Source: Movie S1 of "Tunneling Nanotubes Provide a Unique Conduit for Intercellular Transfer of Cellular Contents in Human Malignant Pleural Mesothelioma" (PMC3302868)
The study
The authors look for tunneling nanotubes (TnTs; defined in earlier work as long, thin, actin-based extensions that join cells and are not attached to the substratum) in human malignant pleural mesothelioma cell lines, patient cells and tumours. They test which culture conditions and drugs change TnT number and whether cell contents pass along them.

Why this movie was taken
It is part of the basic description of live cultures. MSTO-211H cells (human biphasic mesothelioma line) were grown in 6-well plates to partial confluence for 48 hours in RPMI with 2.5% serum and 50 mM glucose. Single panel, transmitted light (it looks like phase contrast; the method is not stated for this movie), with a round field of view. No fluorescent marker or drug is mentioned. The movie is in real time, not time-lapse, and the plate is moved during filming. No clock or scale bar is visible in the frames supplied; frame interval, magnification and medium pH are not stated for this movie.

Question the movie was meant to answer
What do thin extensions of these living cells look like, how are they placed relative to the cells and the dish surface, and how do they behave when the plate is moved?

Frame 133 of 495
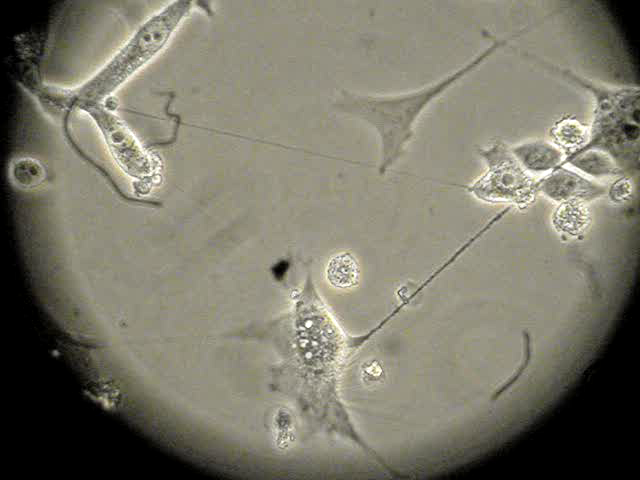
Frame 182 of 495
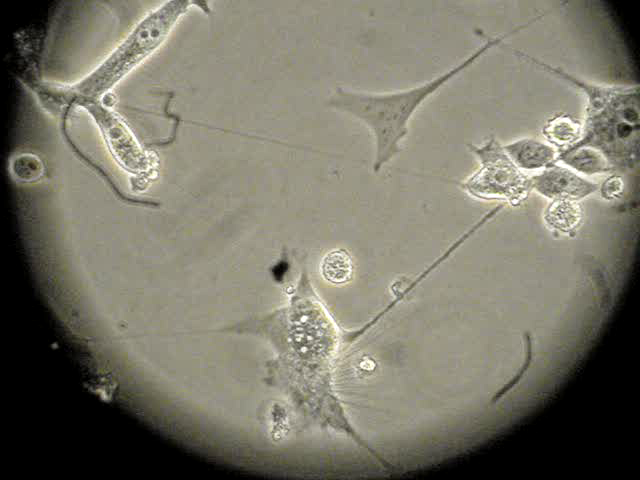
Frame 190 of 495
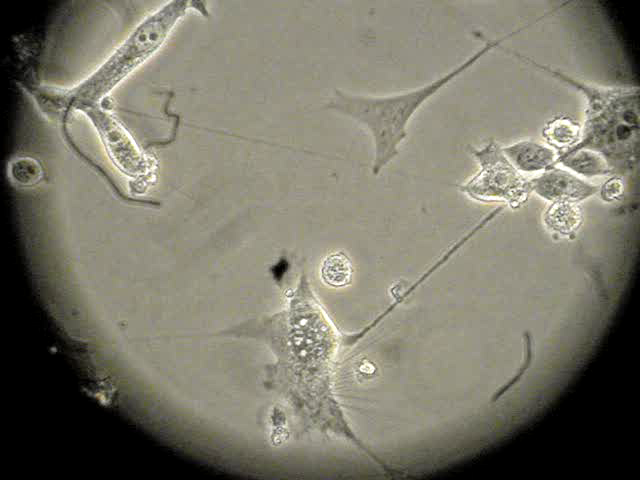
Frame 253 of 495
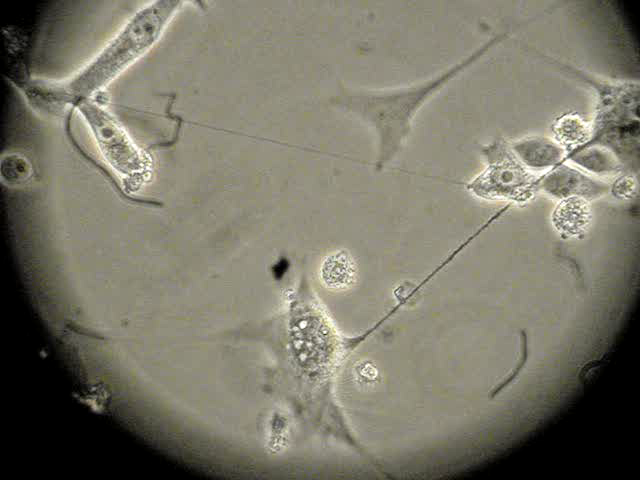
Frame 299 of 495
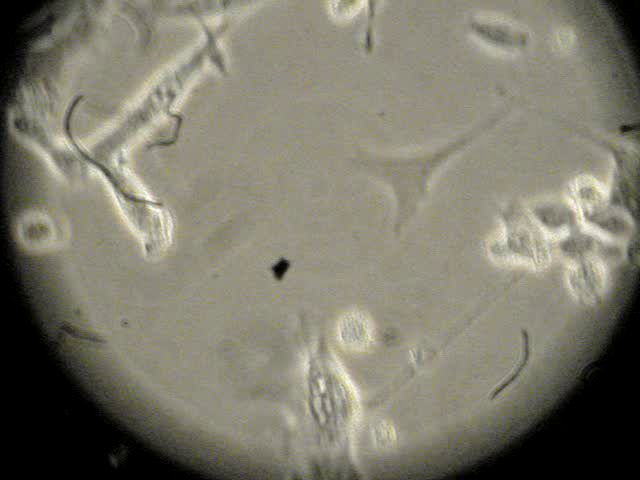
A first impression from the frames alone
The thicker bridge seems to pass over nearer neighbours and reach a more distant cell. At higher focus (frames 226-282) and again at 381-395, the bridge does not stop at the first cell it meets. A dark line continues in the same direction between and over the small cluster cells to the large flat cell. If this is one structure, the cells are joined past nearer neighbours, and the connection cannot be read from which cells are adjacent. The alignment is seen. That it is one membrane-bound strand is inference, because cell borders could supply part of the line.

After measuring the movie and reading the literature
Long cell bridge seems to pass nearer neighbours
In one live mesothelioma culture a thin raised bridge appears to run on over a small cluster of cells to a large flat cell behind them, an arrangement the paper already describes in its figures and which a second movie shows more clearly.

What cannot be settled comes first. Whether this is one membrane-bound strand, and which cell is its partner, needs a z-stack or a dye transfer; a transmitted-light clip offers neither.

Cells of this mesothelioma line are joined by long bridges that hang above the dish. The first reader noticed that the thicker bridge in Movie S1 does not seem to stop at the first cell it meets, and that a dark line goes on across a small cluster to a large flat cell.

The aligned line is real. It is present at several plate positions and keeps its place among the cells when the plate moves. It turns from the free bridge by only about 3 degrees, has a similar width, and broadens where it meets the flat cell. I divided the course beyond the free bridge into five pieces. Three of the five are dark lines in 43 of 43 higher-focus frames and fade with the bridge at low focus; at most 1 of 150 random segments matches any of them in both contrast and focus response. The most telling piece crosses a bright halo between two small cells, which none of the 150 matched. Neighbouring borders stay bright.

Two pieces speak against a simple reading. One, between small cells, fails in all 43 frames: there the line cannot be told from a cell edge. The other, at the blebbing edge of the angular cell, is not resolved, scoring 20.7 on the path and 16.7 beside it. Focus correlation alone is also weak, since random segments often follow focus. The bridge could therefore end on the angular cell and meet a tapered process of the flat cell. I put one strand at about 65% and two meeting structures at about 27%.

Movie S2, from the same medium, has a better example: one strand followed for 363 px over a flat cell and small cells, straight to 0.8 px, with contrast lost at two halo crossings. That is one of three other movies opened; S3 and S4 do not test it.

The paper states the behaviour. The Fig 1b legend says some nanotubes pass over cells, Fig 1d that a long one passes over adherent cells to connect distant cells, and Fig 3a shows actin in one passing over an adherent cell. Later papers describe such tubes as joining non-adjacent cells. What remains is one further live example, and a practical caution: the first cell a bridge touches need not be its partner.

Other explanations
(1) Two structures meeting on the angular cell (about 27%): the bridge ends there and a tapered process of the flat cell comes from the other side. For: unresolved gap (20.7 on path, 16.7 beside it), slight turn, broadening toward the flat cell. Against: close alignment, similar width in the middle, same focus. It would share the bridge's focus too, so the focus test does not separate it from the best explanation. (2) Cell borders or phase halo (about 5%). For: the 'between' piece is a halo beside a cell edge and fails as a line; 1 of 150 random segments equals the edge piece. Against: no random segment equals the halo crossing or flat-cell end; chosen borders stay bright. (3) Dirt or loose fibre (about 3%). Against: the line keeps its place among the cells after plate moves, while the specks and curved fibres stay fixed in the field by eye. A loose fibre lying on the cells is not fully excluded.

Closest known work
Nearest: PMC3302868 itself (opened), same cell line and same behaviour in Fig 1b, 1d and 3a; what is left as new is only one unnamed live example. PMC4215694 (opened, passages): same group, TnTs carry cargo between connected, non-adjacent cells; crossing over cells not described in passages read. PMC7226329 (opened, passages): review, exchange between connected, non-adjacent cells. PMC7601615 (opened, abstract passage): TNTs connect non-adjacent breast cancer cells. PMC5362504 (opened, one passage): nothing relevant. PMC3460850: not in the open collection.

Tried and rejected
The first focus series gave undefined values for the free bridge and the first cluster piece (search window too narrow); replaced by fixed segments. A flat basal process meant as an opposite-focus control gave contrast near zero throughout and was uninformative. Correlation with focus was rejected as sufficient alone, since random segments reach 0.88 at the 95th percentile. Bridging the gap at the angular cell with a path test was tried and is inconclusive. Template match falls to about 0.64 at low focus, so alignment is poorer there.

